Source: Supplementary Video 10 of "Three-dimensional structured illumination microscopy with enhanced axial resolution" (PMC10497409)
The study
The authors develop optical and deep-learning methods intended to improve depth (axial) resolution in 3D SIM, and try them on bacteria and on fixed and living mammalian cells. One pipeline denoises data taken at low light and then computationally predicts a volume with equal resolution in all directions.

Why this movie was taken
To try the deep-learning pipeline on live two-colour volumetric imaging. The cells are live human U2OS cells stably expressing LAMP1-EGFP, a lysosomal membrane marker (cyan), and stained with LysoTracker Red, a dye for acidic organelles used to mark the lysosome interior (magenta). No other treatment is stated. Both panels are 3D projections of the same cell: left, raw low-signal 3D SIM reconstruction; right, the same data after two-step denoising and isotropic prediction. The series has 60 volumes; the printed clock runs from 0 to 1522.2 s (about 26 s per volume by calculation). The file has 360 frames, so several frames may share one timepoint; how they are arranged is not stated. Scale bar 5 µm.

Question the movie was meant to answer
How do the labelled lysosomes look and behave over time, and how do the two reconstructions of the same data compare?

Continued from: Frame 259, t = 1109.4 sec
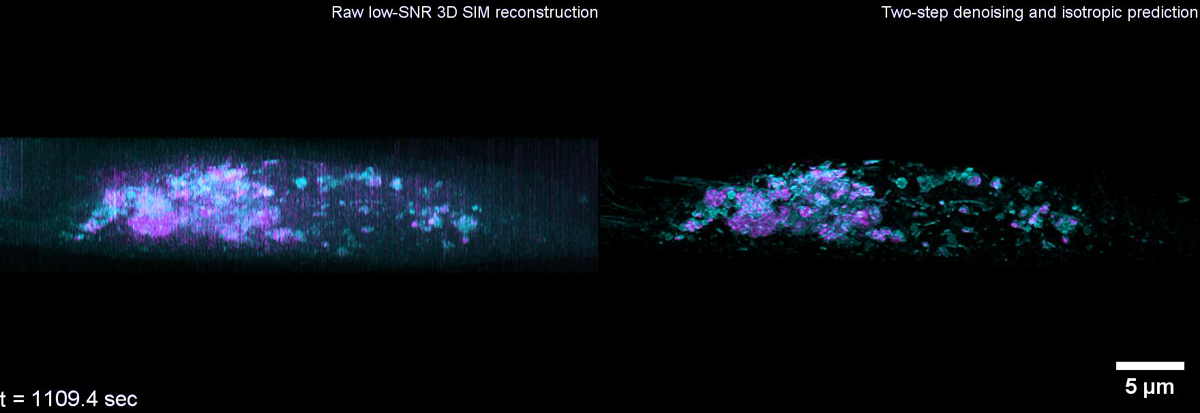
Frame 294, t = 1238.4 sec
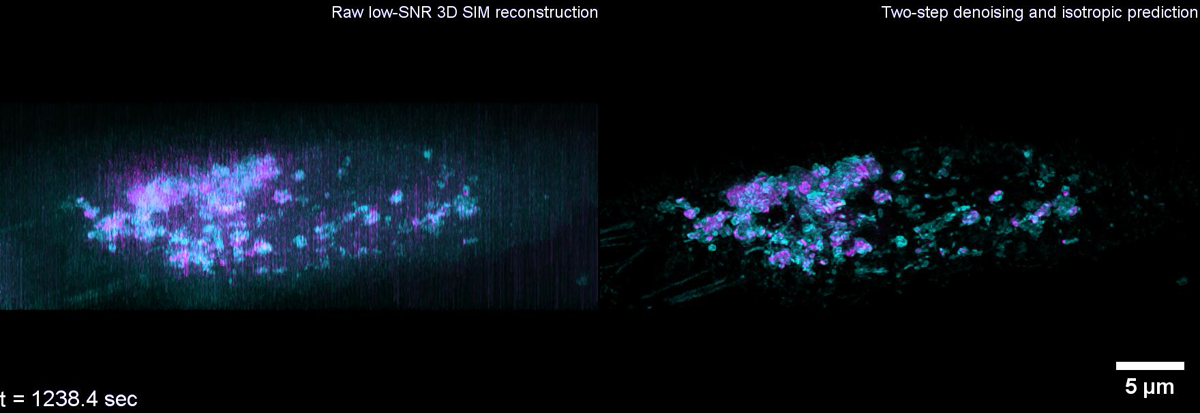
The lysosomes mostly stay where they are from 1109.4 to 1238.4 s, while the view passes edge-on and tilts the other way. Tilting does not alter positions along the cell's long axis, and along it the isolated LAMP1 ring beside the cluster, its dye-containing neighbours and the far-end group barely shift. They are probably tethered or paused.

The cluster seems to divide into a dye-rich band and a looser, LAMP1-rich group, but this gap already widens between views sharing the 1186.8 s clock time, so these organelles had been overlapping in depth. The dye-rich band keeps its LysoTracker, consistent with sustained acidity. Edge-on, the cluster again ends flatly at one face, so it may be cut off there.

The outermost clump again shows a thin, nearly dye-free LAMP1 strand reaching outward by 1212.6 s, at the place where one was traceable before the edge-on views, probably the same tubule. The straighter LAMP1 strands toward the cell margin lie at the opposite face, possibly the attached underside, which favours surface projections over lysosomal tubules.

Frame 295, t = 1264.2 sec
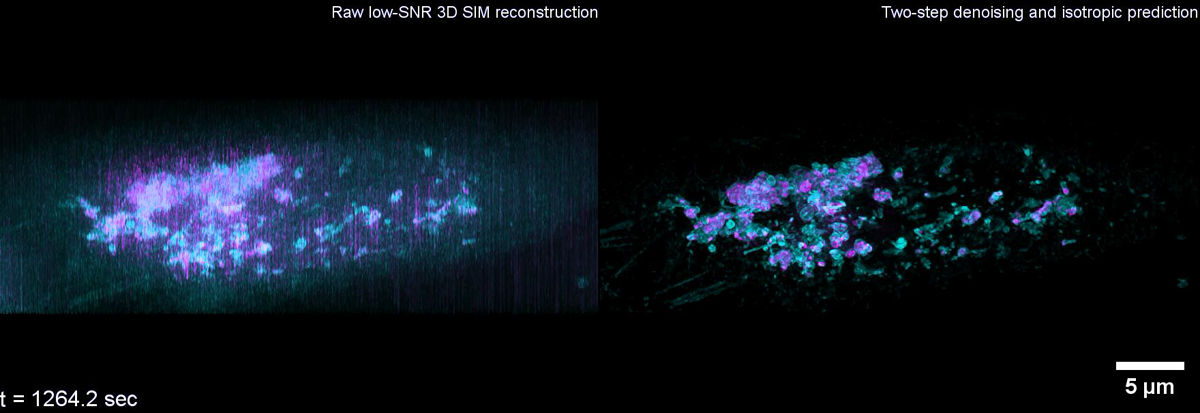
The lysosomes mostly hold position over these 26 s, so tethering or paused transport still dominates. The dye-rich band keeps its neighbours and LysoTracker, consistent with sustained acidity. The isolated LAMP1 ring on its nuclear side and the nearby dye-containing body also stay put, as does the lower lysosome with a small LysoTracker-rich spot beside it. That last pair could be docked, or a membrane and lumen that moved between channel recordings, although persistence in two volumes makes docking more likely.

Near the cluster's outer end, a LAMP1-rich, dye-poor body stands out more clearly in both reconstructions than at 1238.4 s. It lies where a similar body was already bright at 1212.6 s, so it is probably one long-lived, less acidic vesicle that overlapping neighbours had partly hidden; neither arrival nor loss of acidity is shown. The thin LAMP1 tubule on the outermost clump keeps its outward course in the processed volume and is barely traceable in the raw one.

The far-end group remains a slanting chain of small dye-containing bodies, without resolved fusion. The slight opening of the cluster is mainly continued tilt.

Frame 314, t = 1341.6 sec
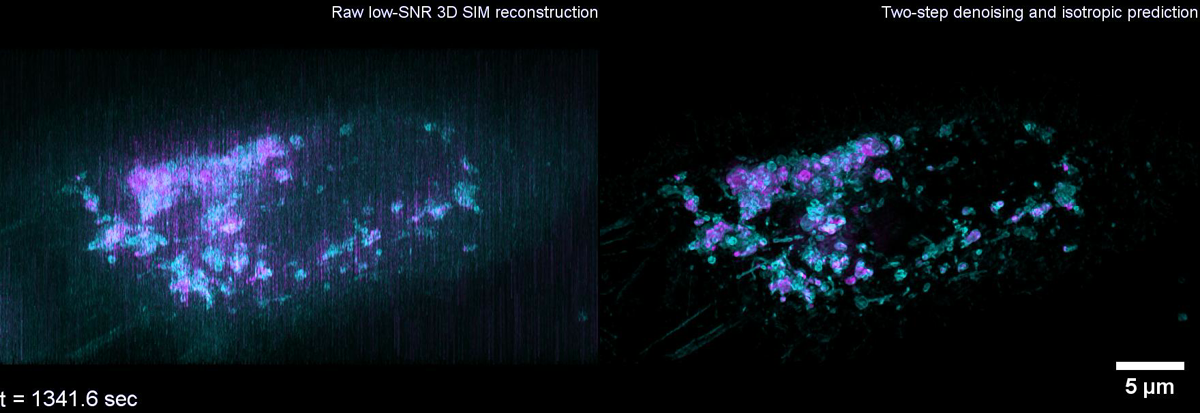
The lysosomes keep their dye-rich core from 1264.2 to 1341.6 s, while LAMP1 membrane at the lower edge of the cluster rearranges. By 1315.8 s a LAMP1-rich, dye-poor tail reaches downward from the lowest clump, where only separate fragments were distinct at 1290 s, and it is still there at 1341.6 s. It may be a short tubule drawn out by a motor, or small vesicles that docked in line; budding is not resolved. The thinner, longer LAMP1 strand that leaves the same clump outward persists throughout and becomes traceable in the raw volume by 1341.6 s, as expected of a stable membrane tubule. Beneath the lower nuclear edge, small LAMP1 bodies and short strands lie in a broken row, favouring vesicles on a shared track.

The lower lysosome keeps its LysoTracker-rich neighbour through three further volumes, which strengthens docking over a channel-timing offset. The isolated LAMP1 ring and the dye-containing body near it also stay, so tethering or paused transport dominates.

The central group's separation from the upper band grows within single clock times, so it mostly reflects the opening view rather than dispersal.

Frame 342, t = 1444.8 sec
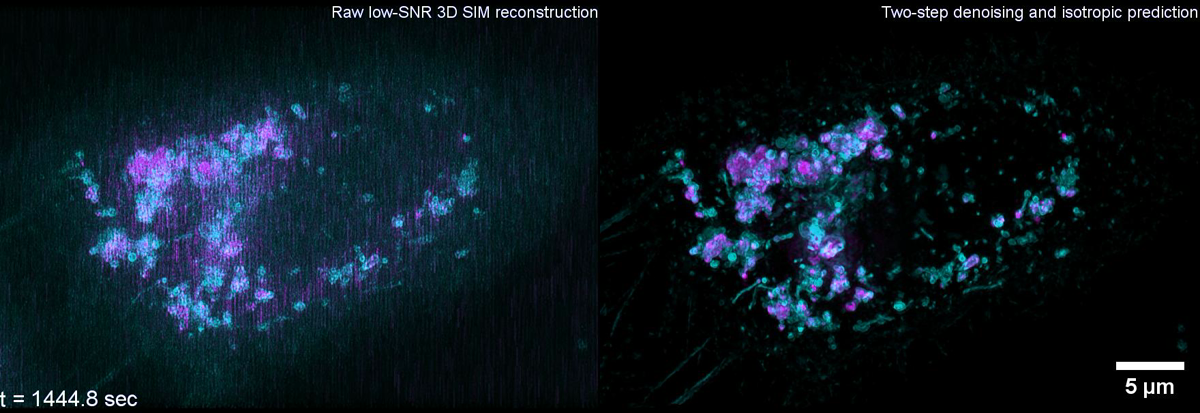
The lysosomes keep their dye-rich core from 1341.6 to 1444.8 s, consistent with sustained acidity, while small organelles remodel around it. The thin, nearly dye-free LAMP1 strand reaching outward from the lowest clump persists in both reconstructions; by 1393 s the processed volume shows it leaving a small ring-like base with a shorter side branch. It is probably a membrane tubule held out by a motor or tether. The short LAMP1-rich tail on that clump regroups into spots, favouring docked vesicles over a tubule.

Over the nuclear region, a small LAMP1 body at the end of a faint LAMP1 row holds little LysoTracker at 1367.4 s but is dye-containing by 1393.2 s and richer by 1419 s, staying nearly in place. It already held some dye at 1341.6 s, so the signal fluctuates. Arrival of another carrier, movement between channel recordings or renewed acidification could each explain this.

The lower lysosome keeps its LysoTracker-rich, LAMP1-poor neighbour through 1444.8 s in both reconstructions, so their pairing is stable rather than temporary. The dye-containing body above the far-end group also stays nearly in place.

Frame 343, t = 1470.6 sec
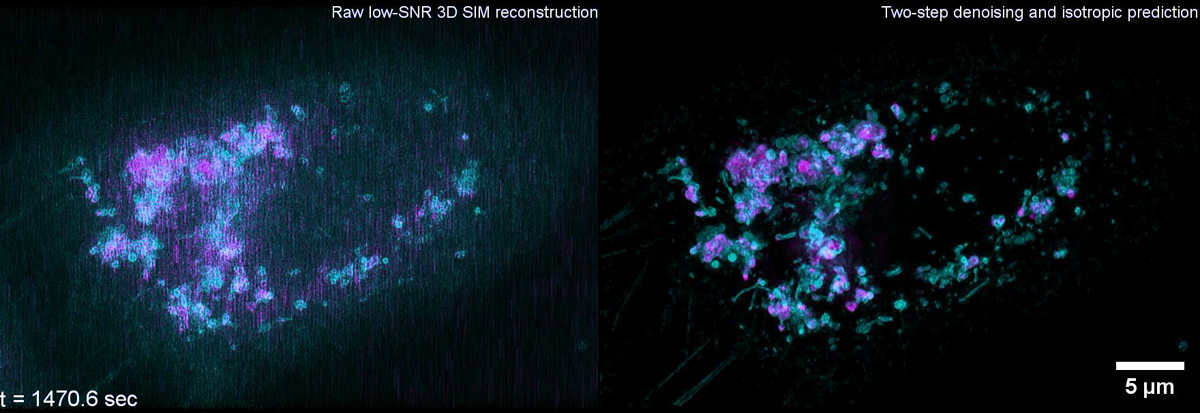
The lysosomes keep their dye-rich core over these 26 s, consistent with sustained acidity and anchoring, and its thin LAMP1 extensions hold too. The strand reaching outward from the lowest clump keeps its course and its small ring-like base in the processed volume; in the raw one it is only faintly traceable, which reflects weak signal in a thin tube rather than retraction. The lower lysosome keeps its LysoTracker-rich neighbour in both reconstructions.

At the lower nuclear edge, a straight LAMP1 strand shifts its angle but stays whole in the processed volume, more like one flexible tubule than a row of independent vesicles.

Small carriers change more. Over the nuclear region, the dye-containing spot is now LysoTracker-rich with almost no LAMP1 over it, its LAMP1 row lying alongside. Above the nuclear side of the upper cluster, a small vesicle that showed mixed signal now appears as a LAMP1 ring with a LysoTracker-rich spot beside it. Each may be two docked organelles, or one that moved between channel recordings, so lumen release should not be inferred.

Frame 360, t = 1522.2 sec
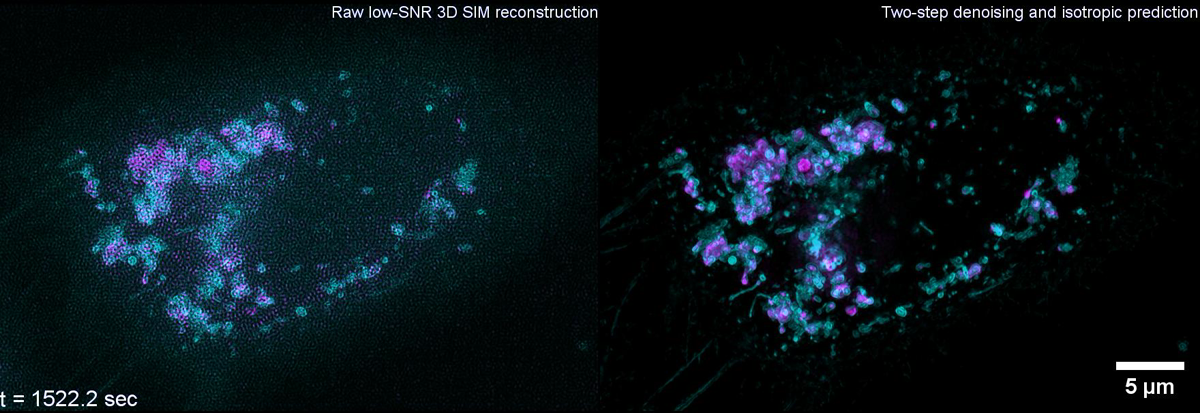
The lysosomes end the recording with their dye-rich core still in place, while one small acidic carrier at the far nuclear end moves again. The stalked LysoTracker-rich body, held in its group through 1496.4 s, lies about 1.4 µm nearer the LAMP1-ring cluster at 1522.2 s and looks elongated; a quick step after a long pause again suggests release from a tether. No fusion is resolved. The largest dye-filled bodies and their neighbours retain LysoTracker through 1522.2 s, consistent with acidity maintained for about 25 minutes. The weaker core signal and returning grain in the raw volume partly follow the face-on view, so alkalinization should not be inferred.

Below the lower cluster, the LysoTracker-rich, LAMP1-poor body keeps its place beside the lower lysosome in both reconstructions. Two thin LAMP1 strands are distinct beside the lowest clump, and the straight strand at the lower nuclear edge is fainter but still present in the processed volume.

Across the movie, anchored lysosomes coexist with long-lived tubules and with carriers that pause for minutes and then move within one interval, but 26 s sampling leaves most of their routes and membrane exchanges unresolved.

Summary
Lysosomes degrade and recycle cargo in an acidic lumen maintained by the V-ATPase. Most here form a crowded, mixed population beside the presumed nucleus. Large LysoTracker-filled, LAMP1-rimmed bodies make a lasting core, probably held by tethers, crowding or opposing motors, though bodies rearrange within it: by 283.8 s a dye-rich lysosome had shifted away from the outer end of its chain. Thin LAMP1 tubules are the most persistent feature of the margins. One reaches outward from the outermost clump by 206 s and recurs at that place whenever the view allows, to the end. A second bridged to a neighbouring clump from about 490 s, lost one attachment between 671 and 722 s, and was in fragments by about 850 s. At the far nuclear end, a LysoTracker-rich lysosome joined by a stalk to a dye-poor LAMP1 ring travelled about 2 µm along the cell's axis from 361 to 464 s, held still until about 800 s, then stepped more than 1.5 µm into another group, where it stayed until a last step at 1522 s. The volume turns to show its opposite face (748.2 s) and back, so "upper" and "lower" swap sides between some notes.

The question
The movie answers partly. Both reconstructions show LAMP1-rimmed lysosomes with varied dye content, a persistent cluster, lasting tubules and carriers that pause for minutes and then move. Sampling every 26 s hides most routes; no fusion is resolved, and the broken bridge is the best candidate for fission. The comparison is clearer: processing suppresses the raw mesh and streaks and makes tubules easier to follow. The gain is greatest near edge-on, at 361.2 and 1238.4 s, where raw organelles smear in depth but processed outlines stay separate. The large bodies, the outward tubule and the stalked lysosome also appear in the raw data; finer detail is predicted, and nothing here independently establishes its accuracy.

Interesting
First, two tubules on one clump had different fates: the outward one lasted, the bridging one broke. In other work on damaged lysosomes, opposing motor adaptors extend and retract such tubules, and KIF5B was not needed (PMC11188082). I am fairly sure of the break, unsure of its cause; image faster with labelled microtubules and perturb candidate kinesins and dynein adaptors.

Second, LysoTracker weakens unevenly. In the processed volume its ratio to LAMP1 falls by about 5% over the whole cell between 0 and 1522 s, but by about a fifth in the nuclear-side lower clump and by nearly half in the far-end ring cluster. Bleaching, dye loss, exchange of organelles or rising pH could explain this, and display scaling is unknown. Use a ratiometric pH probe, with low-dose and bafilomycin controls.

Third, many small LAMP1 rings hold little dye throughout, including the one on the stalk of a dye-rich lysosome. They could be late endosomes, biosynthetic carriers or deacidified lysosomes, and the stalk raises the possibility of a continuous membrane with unequal contents. I am sure they exist, not what they are; test with RAB7, a cathepsin-activity probe and photobleaching of one end of a stalk.

